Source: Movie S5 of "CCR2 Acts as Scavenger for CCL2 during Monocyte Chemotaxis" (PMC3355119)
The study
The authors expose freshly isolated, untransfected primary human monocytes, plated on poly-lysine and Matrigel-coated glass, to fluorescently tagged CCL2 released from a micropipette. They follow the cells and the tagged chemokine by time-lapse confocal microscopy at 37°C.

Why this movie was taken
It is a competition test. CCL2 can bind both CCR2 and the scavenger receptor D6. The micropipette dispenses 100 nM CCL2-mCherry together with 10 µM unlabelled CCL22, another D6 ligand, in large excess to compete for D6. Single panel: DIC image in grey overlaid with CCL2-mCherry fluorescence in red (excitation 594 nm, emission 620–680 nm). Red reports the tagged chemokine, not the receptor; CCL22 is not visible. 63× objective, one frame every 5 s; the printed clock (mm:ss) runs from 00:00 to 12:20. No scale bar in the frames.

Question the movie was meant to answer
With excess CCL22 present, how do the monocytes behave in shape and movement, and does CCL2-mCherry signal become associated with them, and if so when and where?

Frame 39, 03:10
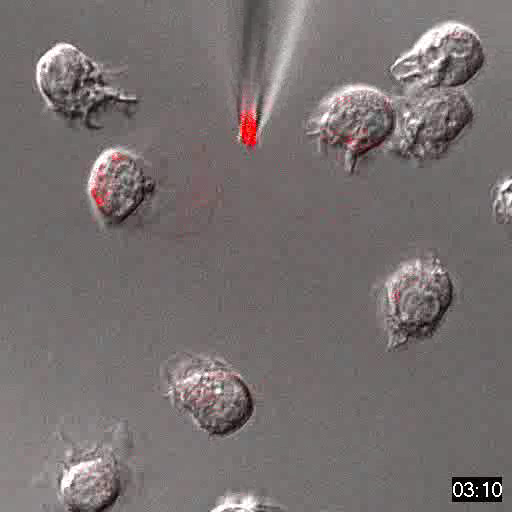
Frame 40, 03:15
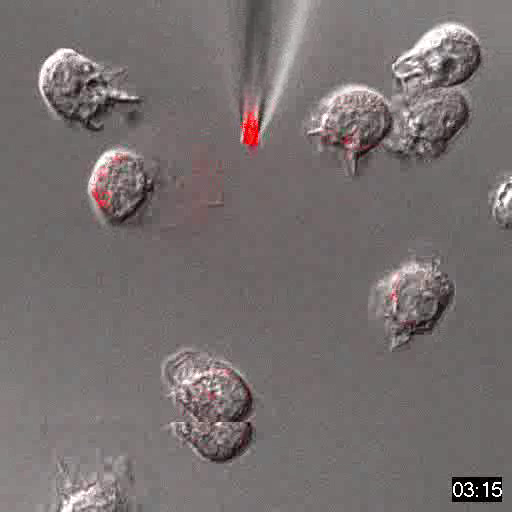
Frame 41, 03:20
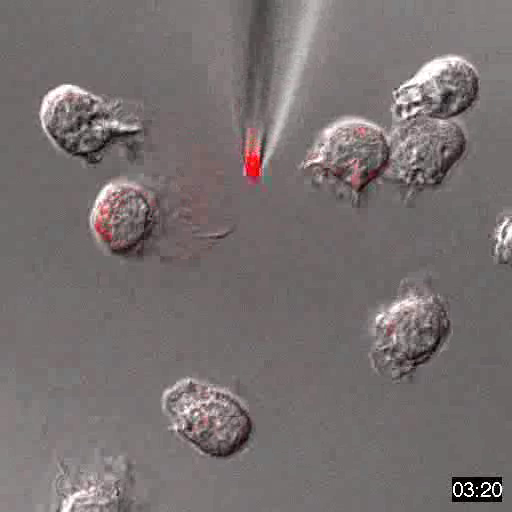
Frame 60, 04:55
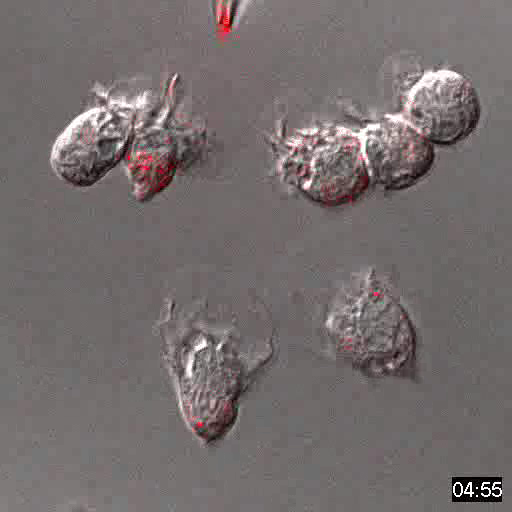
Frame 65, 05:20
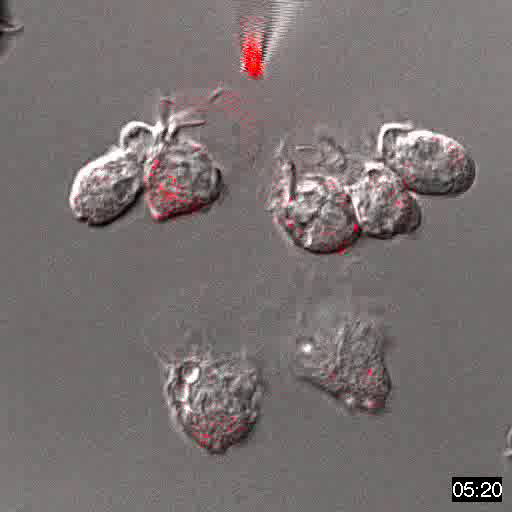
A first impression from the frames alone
Very thin front sheet carries sparse CCL2-mCherry before it can be seen in DIC, then folds back toward a ligand-loaded rear. Seen: a faint CCL2-mCherry haze appears about a cell diameter ahead of the cell at 03:10. Curved DIC ridges follow at 03:15-03:30, and the fan folds into ligand-bearing ruffles by 03:50. Faint arcs recur at 05:20 and resolve into a ruffling veil by 05:35-05:45. The dense grains stay at the rear throughout. Inference: the front may work as a wide, low-density capture surface that gathers ligand and delivers it rearward, so the tagged ligand reports lamella too thin for DIC. Haze over a sheet could instead be free or Matrigel-bound ligand.

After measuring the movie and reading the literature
One cell's thin front carries faint chemokine
One white blood cell near the pipette twice spread a very thin front sheet that glowed faintly with the tagged attractant before crumpling back, but other cells' sheets in the same movie glowed little or not at all.

Monocytes crawling toward CCL2 throw out thin sheets of membrane. Does the red in front of one cell at 03:10 lie on such a sheet, come before DIC, and feed the rear store?

First, what is missing or adverse. In this movie a clearly red front occurs in 1 of 4 cells. The bottom cell's thin fan is plain in DIC but essentially free of red, the right-hand cell's is weak, and so are the neighbour's ruffles. No membrane dye was used. Movie S6, with the CCR2 antagonist, makes no fans, so receptor dependence of the sheet signal is untested. My first alignment after frame 40 had the wrong sign; checks are withdrawn from frame 41 on and replaced by a check.

In the one cell the haze is real. Red excess ahead of it is 8.1-9.3 in frames 26-35 and climbs to 18.1 at frame 40, while boxes across and below the pipette stay at 6.6-8.8 over frames 36-43. By frame 44 the haze band has dropped to 10.4, the strip nearer the cell has risen to 14.2 and the red centroid has moved 21 px inward as DIC ridges appear, although the tip has retreated. The same cell repeats this at frames 62-69. Bleed-through of DIC is excluded by the neighbour's strong but pale ruffles. Chosen fans agree in S1 (2 of 2 cells) and S7 (1 of 2 clearly).

'Before DIC' fails in 0 of 2 events: DIC texture rises with red, a faint DIC line is visible at frames 36-38, and a codec refresh falls at 36-37. The second event shows both together.

Best reading (inference): ligand bound to surface receptors on a thin lamella, in this cell. The paper reports perimeter ligand, CCR2-blockable uptake and rear endosomes. Nearest is PMC2855346, which showed uniform receptors and noted that front ruffles add membrane and apparent receptor density. What is left is the sheet-to-ruffle sequence with endogenous ligand; the source text does not describe it and Fig. 4 misses it.

Delivery is untested. Rear red is higher after folding (about 30,000 to 40,000), which fits it, but the larger rise, 6,000 to 33,000, came before the haze was secure, and no fan-free control or spot track exists.

Verdict: a modest one-cell observation of a known kind; drop the timing claim and the capture model unless raw channels with a membrane dye support them.

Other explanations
1. Codec or overlay artefact: ~13% as the whole cause; likely cause of the apparent red-before-DIC order. FOR: block-shaped haze, refresh at 36-37, G/B fall. AGAINST: growth over 38-40 after the refresh, then inward movement with the fold, and a second event.
2. Free ligand plume: ~8%. FOR: a plume exists below the tip. AGAINST: boxes across and below stay near level while the haze doubles; red stays as the tip retreats.
3. Matrigel-bound ligand: ~5%. FOR: centroid steady for frames 38-40. AGAINST: shifts 21 px inward by frame 44 and leaves the outer strip.
4. Dilute fluid trapped in or under the veil: ~5%. FOR: would look like sparse red on a fold. AGAINST: the equally close neighbour's ruffles are nearly free of red; S4's fluid tracer could not decide it.
5. Active capture and rearward delivery: ~4%. FOR: rear red higher after folding (about 30,000 to 40,000). AGAINST: most rear load precedes the sheet; ordinary uptake continues throughout.

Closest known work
PMC2855346 (same laboratory, 2010; passages opened) is nearest. Tagged alpha2A receptor is uniform relative to membrane dye in THP-1 cells; ruffling and lamellipodia add membrane at the front, giving an apparent rise in receptor density; it cites slow CCL2-CCR2 dissociation (half-life >200 min). Same: receptor-covered front membrane. Left as new: endogenous ligand signal on a thin sheet that folds into ruffles, in one monocyte here.
PMC3355119 (source, opened): perimeter binding and rear endosomes.
Abstract openings only: PMC2518865 (virus particles moved along actin-rich protrusions; different cargo and cell, single particles tracked); PMC5299216 (bead moved rearward on a lamellipodium; precedent for surface transport only); PMC6321256 (tagged CCL19/CCL21; no front-sheet claim in the opening).

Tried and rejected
Frame-41-onward values of checks: wrong sign of stage shift; withdrawn, redone in a check. Rear-load script: failed, redone with a fixed box; no control without a fan, so it does not test delivery. General claim that front sheets carry ligand: rejected for this movie. S4 EYFP as fluid control at fans: unusable. DIC bleed-through: rejected. Spot tracking not attempted because of 8-16 px colour blocks.

